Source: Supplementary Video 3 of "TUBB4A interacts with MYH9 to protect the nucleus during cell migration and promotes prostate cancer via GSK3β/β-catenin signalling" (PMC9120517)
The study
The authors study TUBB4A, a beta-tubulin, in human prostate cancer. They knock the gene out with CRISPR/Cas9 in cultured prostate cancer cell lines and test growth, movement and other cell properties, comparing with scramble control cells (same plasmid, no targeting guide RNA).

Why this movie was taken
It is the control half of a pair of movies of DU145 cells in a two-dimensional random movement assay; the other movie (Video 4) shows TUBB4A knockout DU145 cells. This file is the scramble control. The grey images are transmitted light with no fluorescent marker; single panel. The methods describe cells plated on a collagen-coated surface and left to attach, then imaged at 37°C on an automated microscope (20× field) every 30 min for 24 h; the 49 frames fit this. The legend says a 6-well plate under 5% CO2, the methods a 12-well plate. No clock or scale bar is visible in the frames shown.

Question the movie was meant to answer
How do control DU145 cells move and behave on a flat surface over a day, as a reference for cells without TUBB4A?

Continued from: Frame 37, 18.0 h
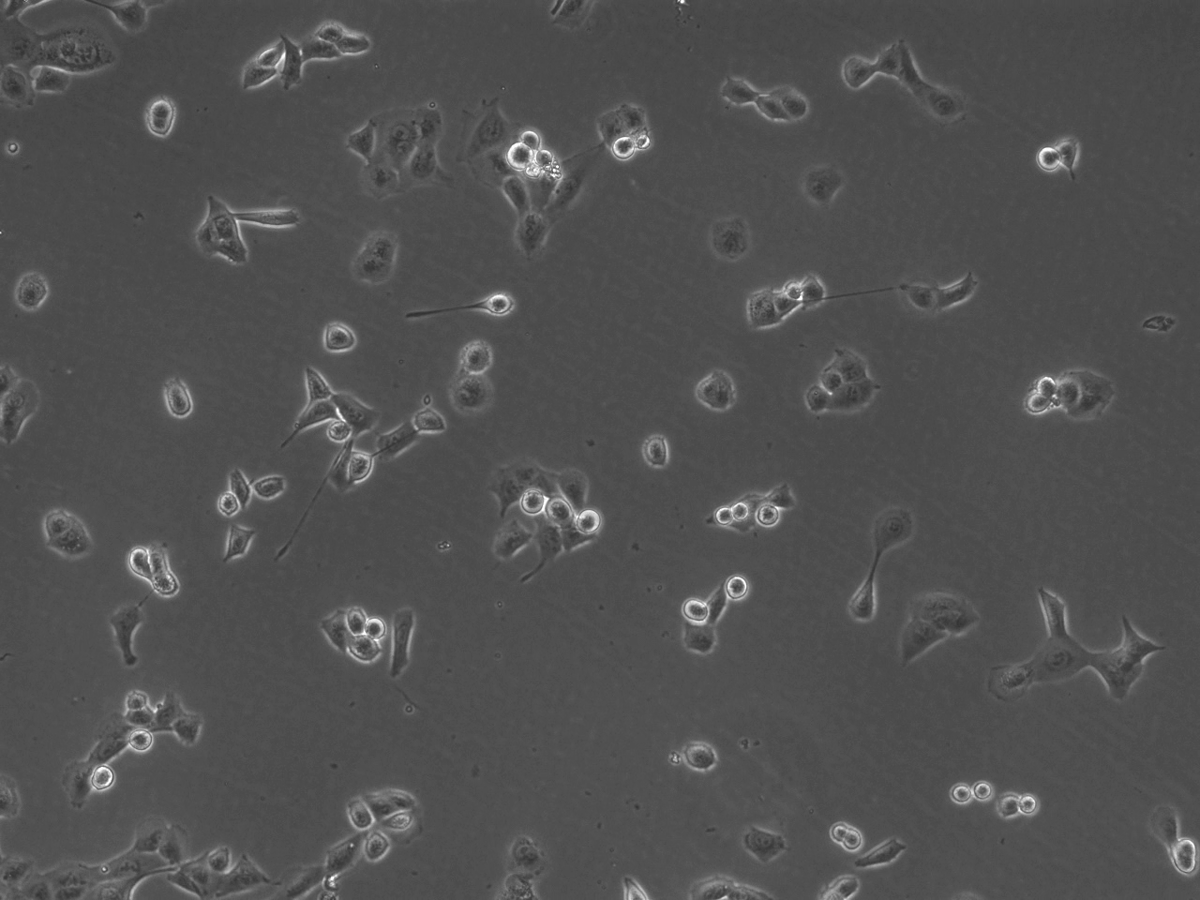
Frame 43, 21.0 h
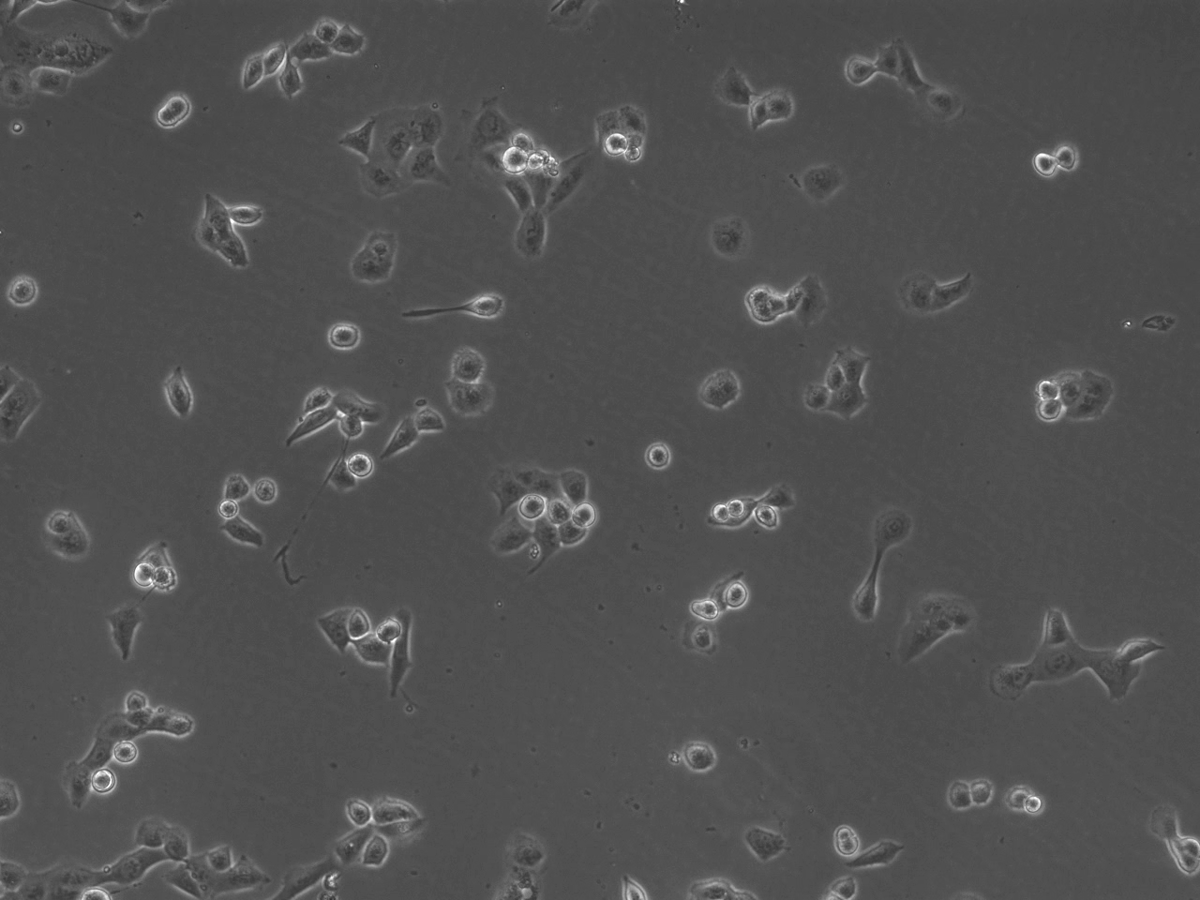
The DU145 cells have become nearly stationary, and the slowdown now affects rear retraction as well as protrusion and division. At upper left, a spindle attached to a small group draws in its free arm gradually over the full three hours, whereas earlier tails collapsed within 30 min. The long strand right of centre is the exception, disappearing between 19.0 and 19.5 h. The tailed cell near the centre-left stays put, its tail still held.

Several isolated cells round further, but I see no clear new cleavage. A long-rounded lower-left sphere pinches into two unequal lobes at 20.0 h yet is one sphere again by 20.5 h, so this was a bleb or a failed furrow rather than a division. The first lower-centre sphere is undivided after seven hours, so delayed or arrested mitosis, or prolonged contraction, fits better than normal division.

The cells are slowed rather than uniformly dying: a rounded cell beside the lower-left-of-centre spindle flattens into an angular shape, and one lower-right doublet slowly spreads, without widespread fragmentation. The paired knockout movie is just as still, so these hours are a doubtful motility baseline for either. The hook now at the end of the lower-left tail drifted there, so it is not a new protrusion.

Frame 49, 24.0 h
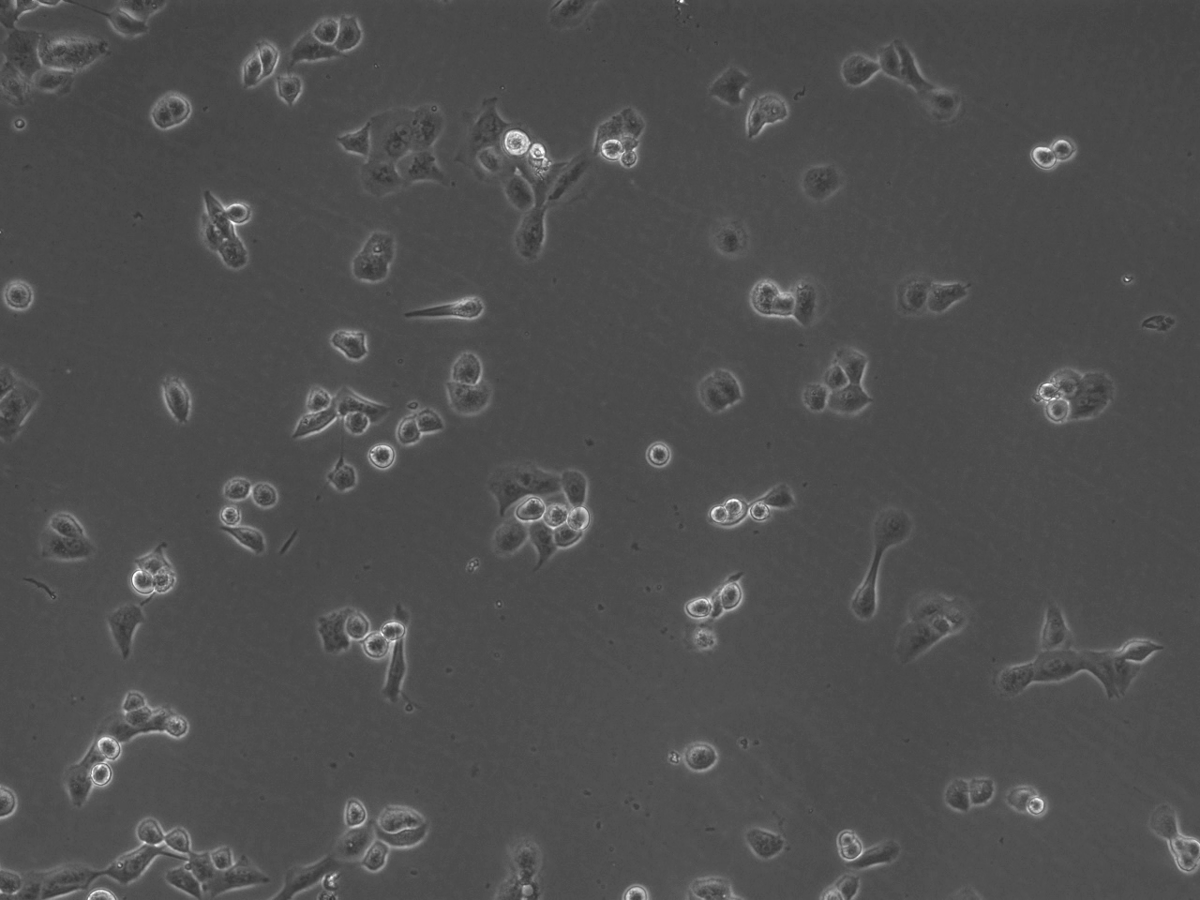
Slow contraction and slow re-spreading now dominate the DU145 cells, with little net crawling. Near the centre-left, the tailed cell's front draws back toward its fixed tail tip, shortening the cell by about a fifth, so the rear adhesion now acts as an anchor. A spindle below it shortens against its partner, a top-left group loosens into separate pieces, and a small spindle at the lower edge becomes a sphere by 22.0 h, probably as tension outcompetes spreading and contacts.

Some cells recover: an isolated oval near the left cluster gradually becomes a flat, angular cell after 22.0 h, and a teardrop at upper right broadens. Dimming alone is not recovery, because stuck debris has dimmed as well. The first lower-centre sphere is only slightly oval and undivided after ten hours; without fragmentation, prolonged mitosis or lasting contraction fits better than death. I see no convincing new cleavage: the upper-left oval shows two bodies, but it formed from two touching cells that contracted together. The hook breaks away by 21.5 h, confirming debris.

Because the slowdown began soon after 15 h in both movies of the pair, the first 15 hours are the safer reference for comparison with knockout cells.

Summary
DU145 cells with intact TUBB4A alternate between crawling and dividing, and each state uses the same cytoskeleton differently. In crawling cells generally, actin protrusion, integrin grip and actomyosin contraction drive movement, while microtubules support polarity and build the mitotic spindle. At 0 h most cells are single and flattened, with spikes on all sides. By 7 h many are spindles or have several arms, but fronts last only a few hours and most cells travel little: a typical outline shifts only about 5% of a cell diameter per half hour. Through about 15 h, spread or elongated cells round up, usually cleave within about one to two hours, and re-spread soon after. One pair stays linked by a strand that parts at 3 h. By 15 h many cells sit in groups, formed both by daughters staying close and by cells crawling into contact. Soon after 15 h movement fades, and by 18 h cells have contracted across the field, outline shifts have fallen to about 2% and clear cleavages have become rare. Until 24 h the cells mostly shorten or slowly re-spread, without widespread fragmentation.

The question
The movie answers it partly. Control cells attach, form and lose polarity repeatedly, make and break contacts, and divide often, with large differences between cells. The 0, 7, 11 and 15 h frames show this range, including the long spindles at 7 h and the tailed cells at 15 h. The last nine hours are a doubtful baseline. The knockout movie slows at the same time, so the two films remain matched, but that part reports a disturbed culture more than the genotype. Outline shifts are a rough measure, so speed and persistence still need cell-by-cell tracking over the first 15 h, with dividing and floating cells excluded. One control field cannot show what TUBB4A does.

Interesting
First, the slowdown after about 15 h affects protrusion, tail retraction and division together. It starts with a small shift of the field and fading of stuck debris, and the knockout DU145 movie shows a matching shift and slowdown, while the control PC3 movie does not. I am confident the disturbance was shared by the DU145 run but unsure what it was; cooling, pH drift or evaporation could fit. Logging the stage conditions, refreshing medium and comparing unimaged wells would test this.

Second, several cells hold long, straight tails, one from about 14 to 24 h, when its front finally draws back. Rear adhesions may outlast the forces that should release them. In other cells, microtubules targeted to focal adhesions promote their sliding and disassembly (PMC11217342), so slow tail release is a place where tubulin could matter. I am moderately sure of the tail behaviour, but this tail outlasts the onset of the slowdown, which may prolong it; paxillin and microtubule imaging, with myosin II or focal adhesion kinase inhibition, would test whether turnover is limiting.

Third, a very broad, granular cell near the upper-left corner appears to persist from 0 to 24 h with no division I could see, while others cycle. It could be polyploid or senescent. This is a guess, because identity is inferred from place and appearance; DNA content, nuclear counts and senescence staining would test it.

